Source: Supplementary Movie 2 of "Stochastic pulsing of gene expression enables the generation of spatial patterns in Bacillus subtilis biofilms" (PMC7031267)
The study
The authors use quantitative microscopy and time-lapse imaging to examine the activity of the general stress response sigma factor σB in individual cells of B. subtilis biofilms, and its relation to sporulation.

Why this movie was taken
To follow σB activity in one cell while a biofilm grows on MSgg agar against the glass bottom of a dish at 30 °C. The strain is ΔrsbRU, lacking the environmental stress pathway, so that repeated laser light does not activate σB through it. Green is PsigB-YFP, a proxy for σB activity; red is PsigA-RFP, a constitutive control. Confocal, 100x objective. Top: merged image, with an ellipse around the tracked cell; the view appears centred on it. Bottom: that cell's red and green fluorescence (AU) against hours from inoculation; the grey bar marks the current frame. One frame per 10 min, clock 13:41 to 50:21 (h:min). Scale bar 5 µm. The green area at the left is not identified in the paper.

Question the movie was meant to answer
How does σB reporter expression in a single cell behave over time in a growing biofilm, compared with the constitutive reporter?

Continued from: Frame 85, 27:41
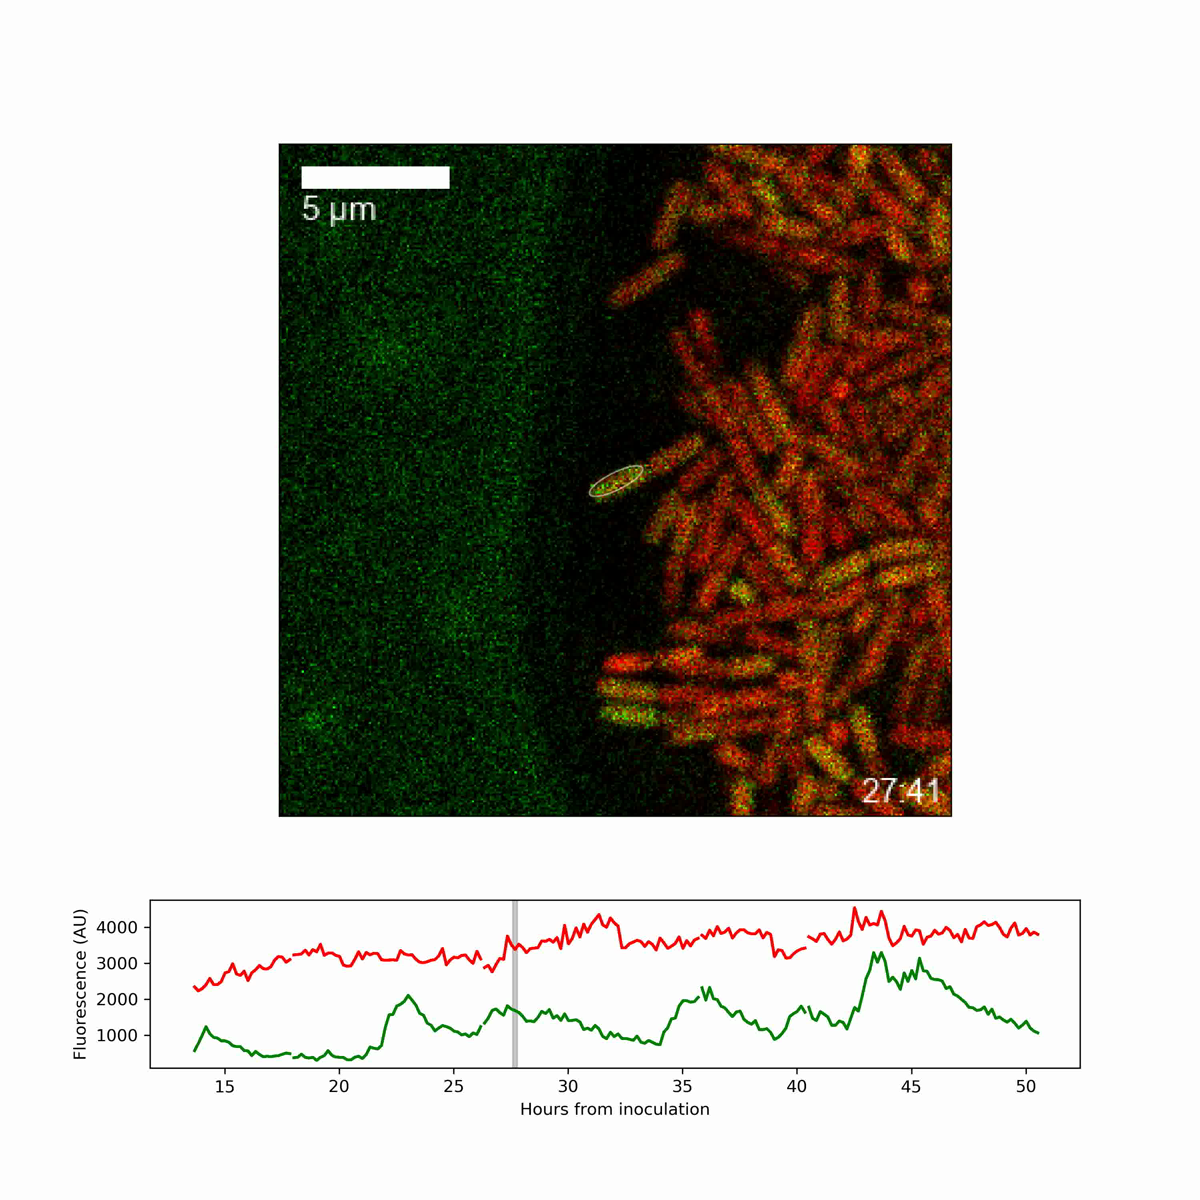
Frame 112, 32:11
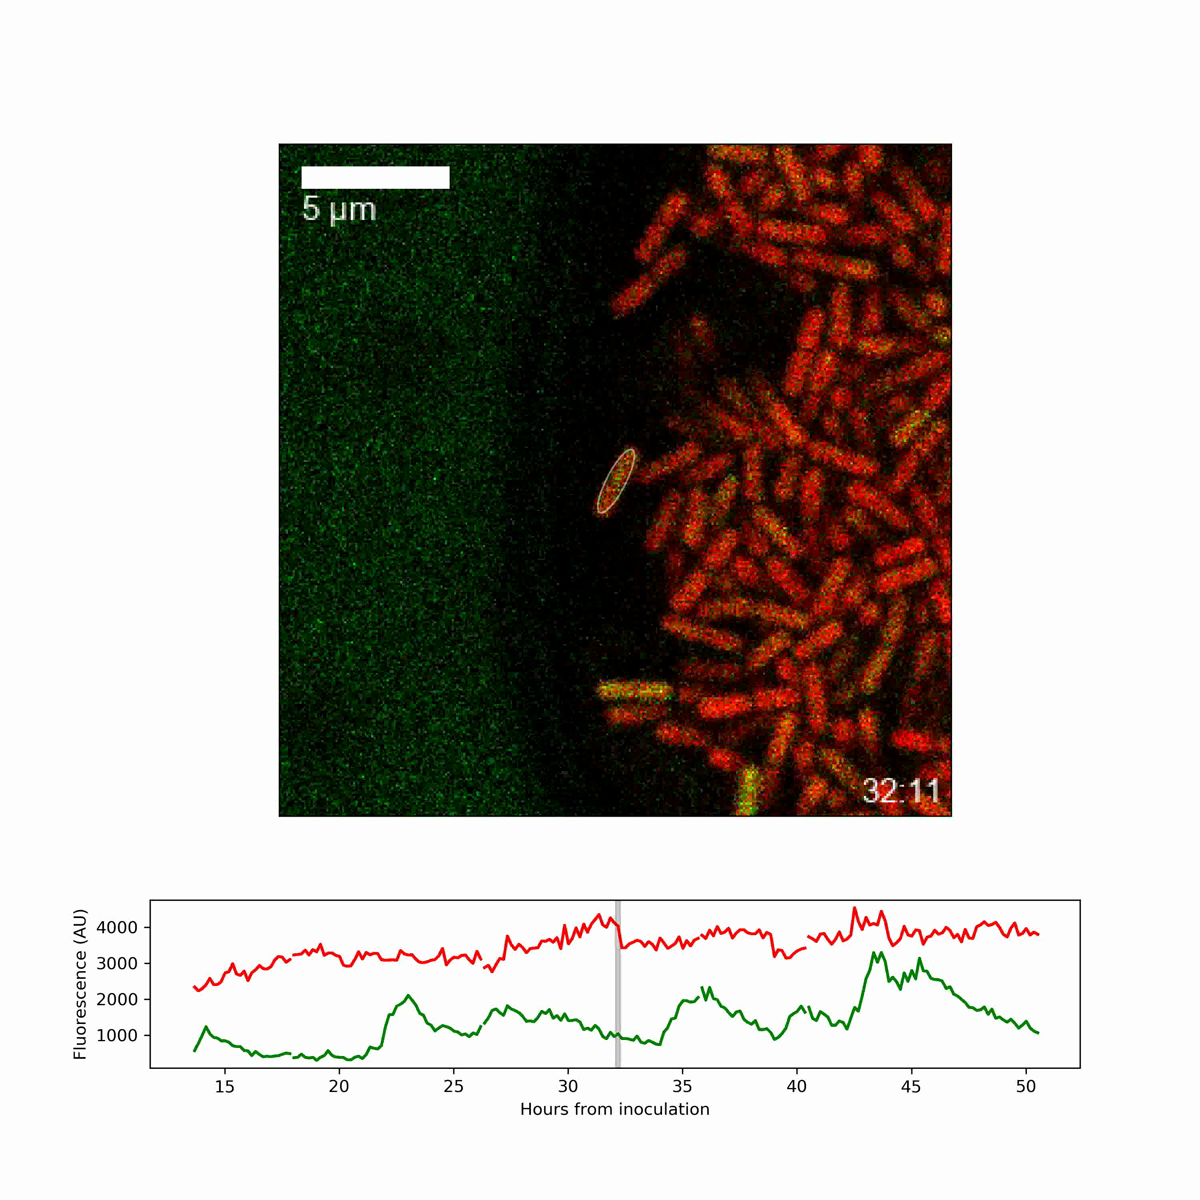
The tracked cell lets its third σB activation subside, after a brief dip and recovery around 28:20–29:10. PsigB-YFP then slips from about 1,600 to 1,000 AU, back to the post-pulse floor seen near 25:41, while PsigA-RFP climbs from about 3,400 to over 4,000 AU. RsbW has probably recaptured most σB. After 29:11 the cell lengthens only about 5–10%, so dilution cannot explain the loss. Its slow growth without raised σB suggests that σB is not what holds growth back.

Between 28:51 and 29:41 the cell swings about 35° out of line with its sister, roughly half of it in the single step to 29:11, probably because their shared pole has come apart.

RFP brightens across the field and several interior YFP-positive rods fade, so a shared influence or imaging change may contribute to both trends. Yet two marginal rods behave differently: one is strongly YFP-positive by 28:31 and stays so, while another turns on after 31:21 beside an RFP-dominated neighbour. Individual pulsing thus continues.

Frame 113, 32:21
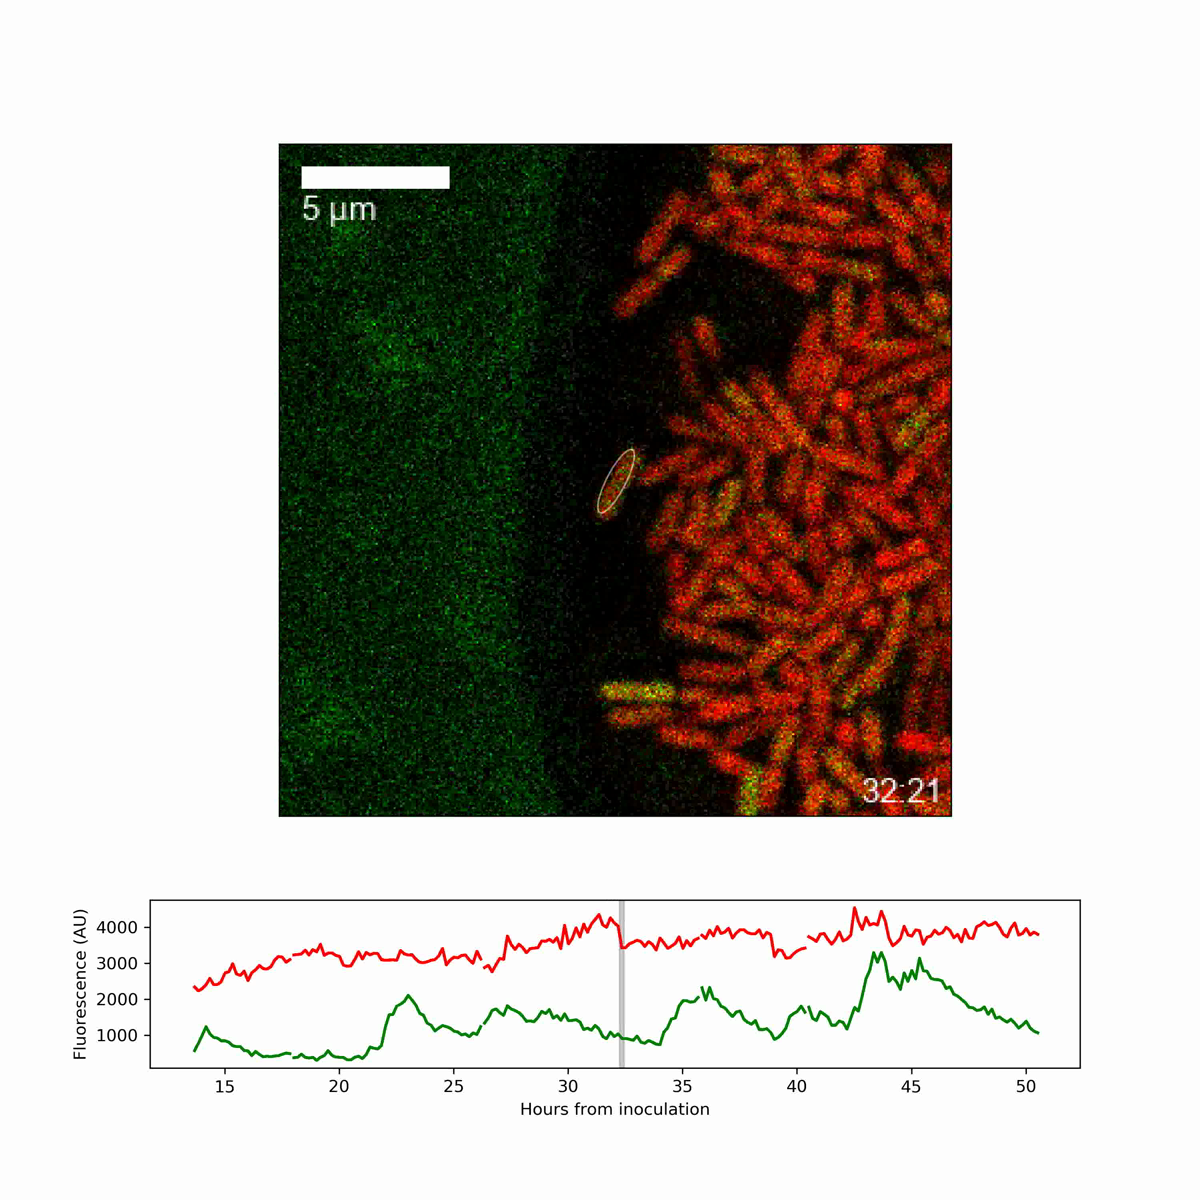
The tracked cell stays in its low-σB state, with no sign of a new activation. PsigB-YFP is near 900–1,000 AU, so RsbW presumably still holds most σB. PsigA-RFP falls from about 4,000 to 3,450 AU in ten minutes, while the cell neither lengthens nor divides. Dilution cannot remove a stable protein that fast, and a refocus is the likelier cause: rods throughout the layer, including two faint ones in the gap along the margin, become clearer at once without the tracked cell moving.

These cells therefore probably lie at different depths, with the tracked one now slightly out of the best plane. This makes the earlier RFP climb above 4,000 AU less trustworthy as a rise in expression. The YFP decline before the shift was gradual and is less easily explained this way.

The two strongly YFP-positive marginal rods remain distinct from RFP-dominated neighbours, so σB differences between cells survive the change of plane.

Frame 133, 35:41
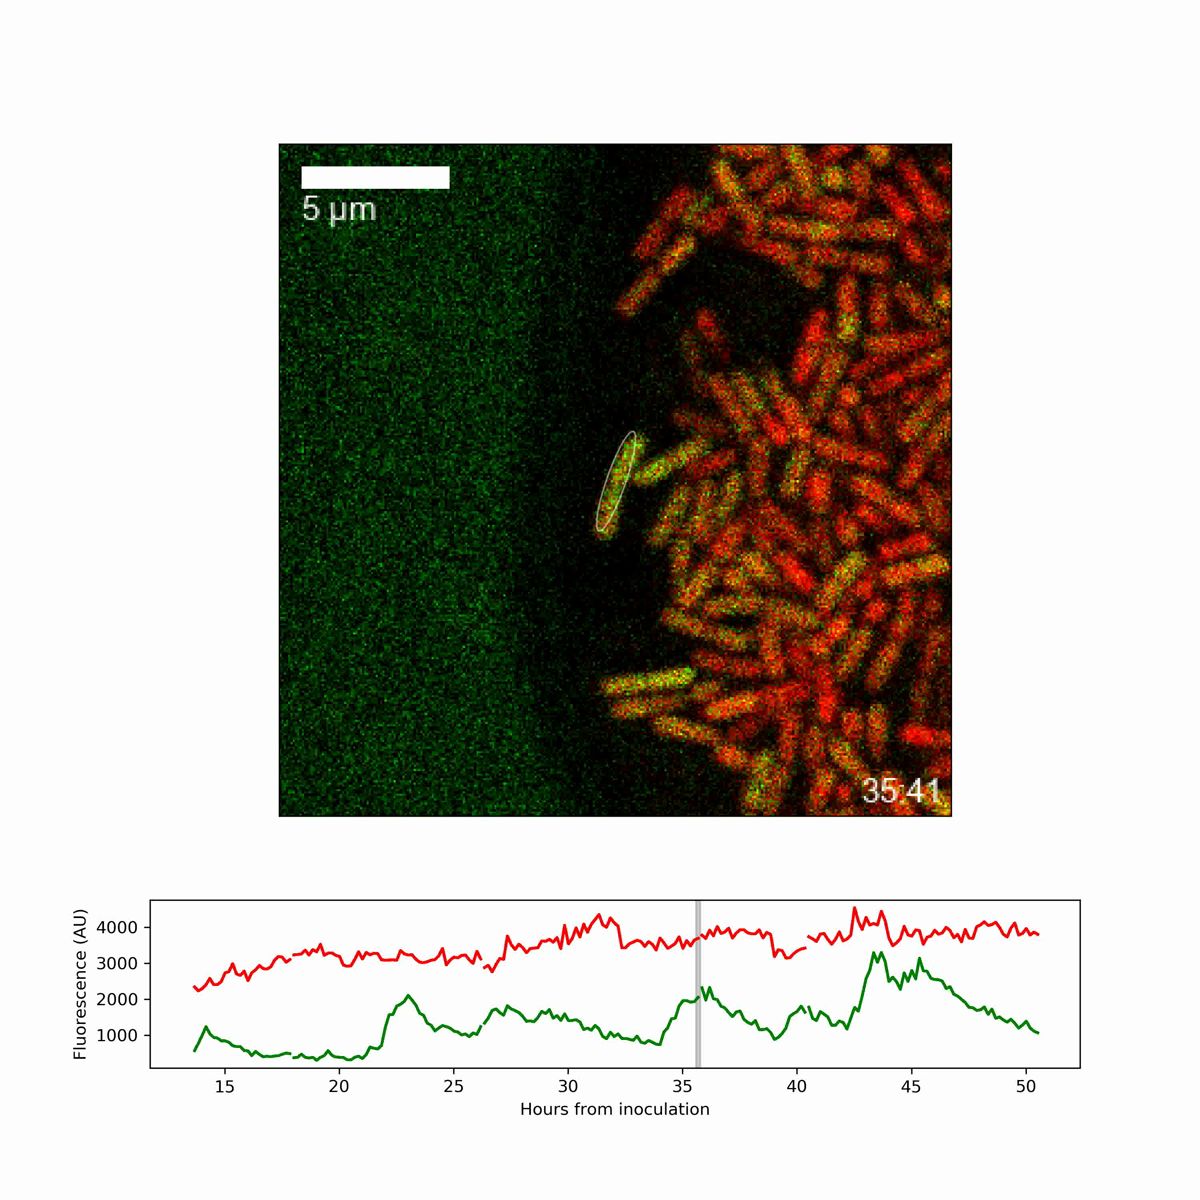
The tracked cell switches σB on again, in its fourth activation, while growing briskly. Until about 34:01 PsigB-YFP slips from about 900 to 750 AU as the cell lengthens by roughly a quarter, about what dilution alone would give if RsbW held nearly all σB. YFP then climbs to about 1,950 AU by 35:00 and levels near 2,050 AU, while PsigA-RFP stays around 3,400–3,700 AU. The cell keeps elongating, from about 2.4 to 3.5 µm overall, so YFP synthesis outruns dilution and σB activation does not require growth arrest.

This time neighbours join in. The adjacent rod, probably its sister, is YFP-positive by 34:01, before the tracked cell, and several rods just behind turn on between about 33:30 and 34:30. A shared local cue, perhaps an energy dip sensed through RsbP, therefore probably adds to the cell-intrinsic triggering favoured earlier. RFP-dominated rods remain among them, so any such cue seems to bias individual cells' switching without dictating it.

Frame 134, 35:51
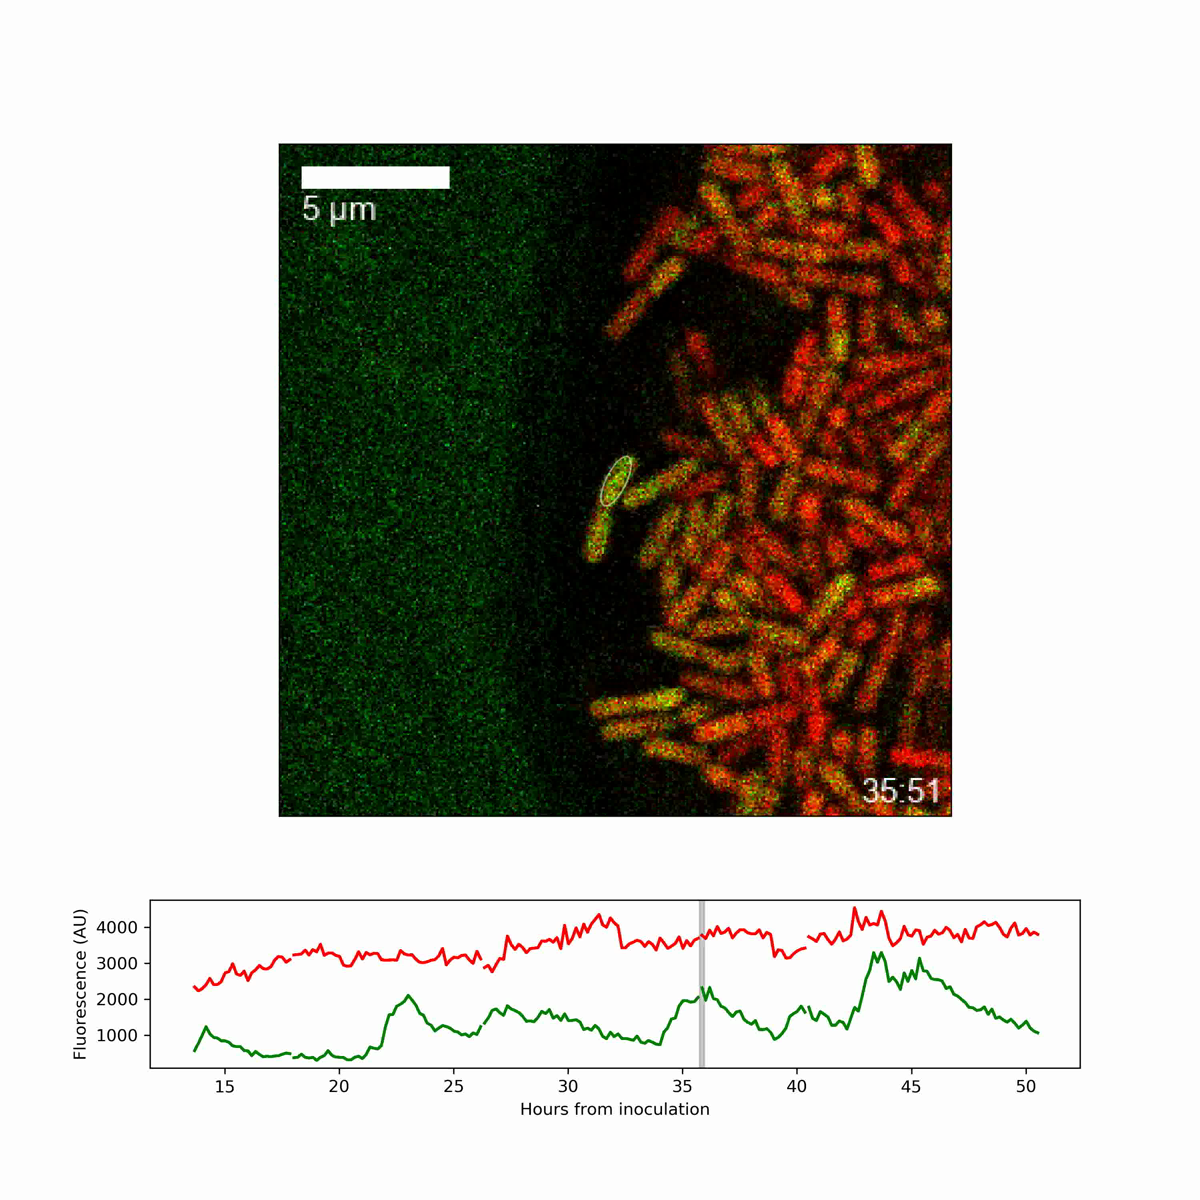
The tracked cell divides near the top of its fourth σB activation, so even a strongly induced stress response does not block division here. The rod of about 3.5 µm is resolved as two end-to-end rods of roughly 1.7–1.8 µm, and tracking passes to the daughter nearer the adjacent YFP-positive rod, with a break in both traces. The septum itself was probably built earlier, while YFP was climbing. Marked divisions have now come with σB off, partly on and high, so division is not tied to one σB state.

Both daughters are YFP-positive, as expected if they share the mother's YFP, σB and regulators. The tracked one reads about 2,300 AU against the mother's 2,050, while PsigA-RFP barely changes, near 3,700–3,800 AU. That small YFP step could reflect slightly unequal sharing, continued maturation or how the new outline fits, so it need not mean a fresh activation. Nearby cells largely keep their σB states over these ten minutes.

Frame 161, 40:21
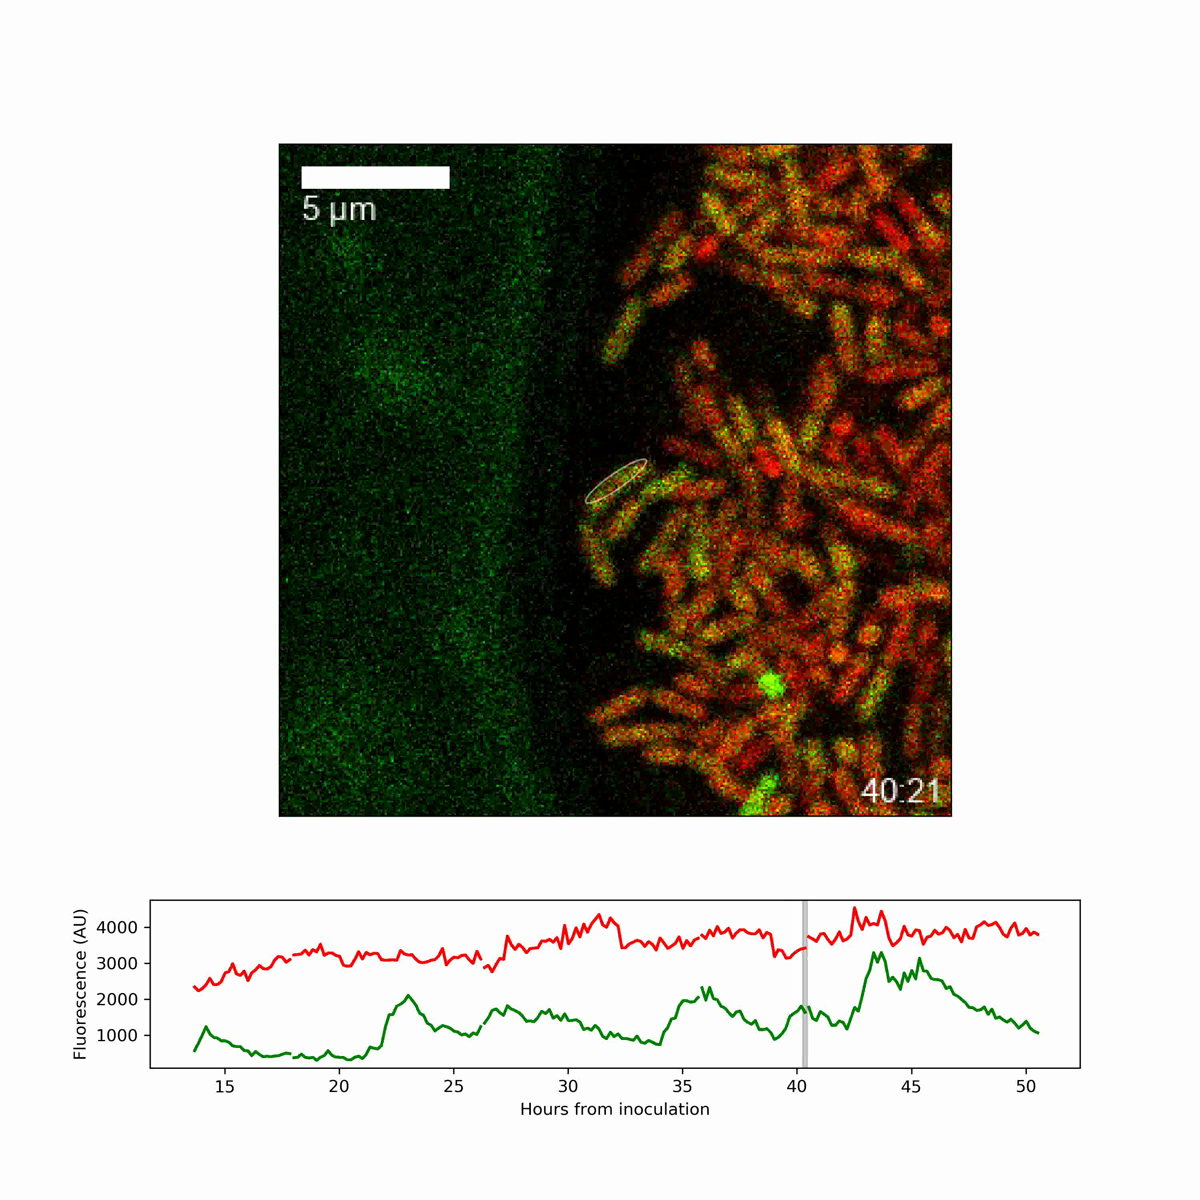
The tracked daughter ends its fourth σB pulse and begins a fifth. After a brief second peak, PsigB-YFP falls from about 2,300 to 900 AU by roughly 39:00. PsigA-RFP stays near 3,700–4,000 AU for most of that fall, so the loss is σB-specific. The cell lengthens by about 30% by 38:51, too little for dilution alone, so RsbW recapture of σB probably acts alongside YFP loss or bleaching. Its sister stays strongly YFP-positive through 38:51, so the two diverge despite similar inheritance from a highly induced mother.

The whole layer blurs in one step at 39:01, as a change of plane would do, and RFP drops toward 3,200 AU, so the very bottom of the YFP trough is exaggerated. YFP then rebounds to about 1,700 AU by 40:11. Over that rise sharpness and RFP stay nearly steady and average YFP in surrounding cells barely changes, so this is probably true reactivation in the tracked cell.

Elsewhere, a rod at the margin turns strongly YFP-positive from about 38:00. A compact, intensely YFP-positive object appears deeper in the layer at 39:01 and is at its brightest by 39:21. It emerges at the end of a YFP-positive rod as the plane changes and keeps ordinary RFP, so it is most simply an induced cell seen end-on, though a dying cell or spore is not excluded.

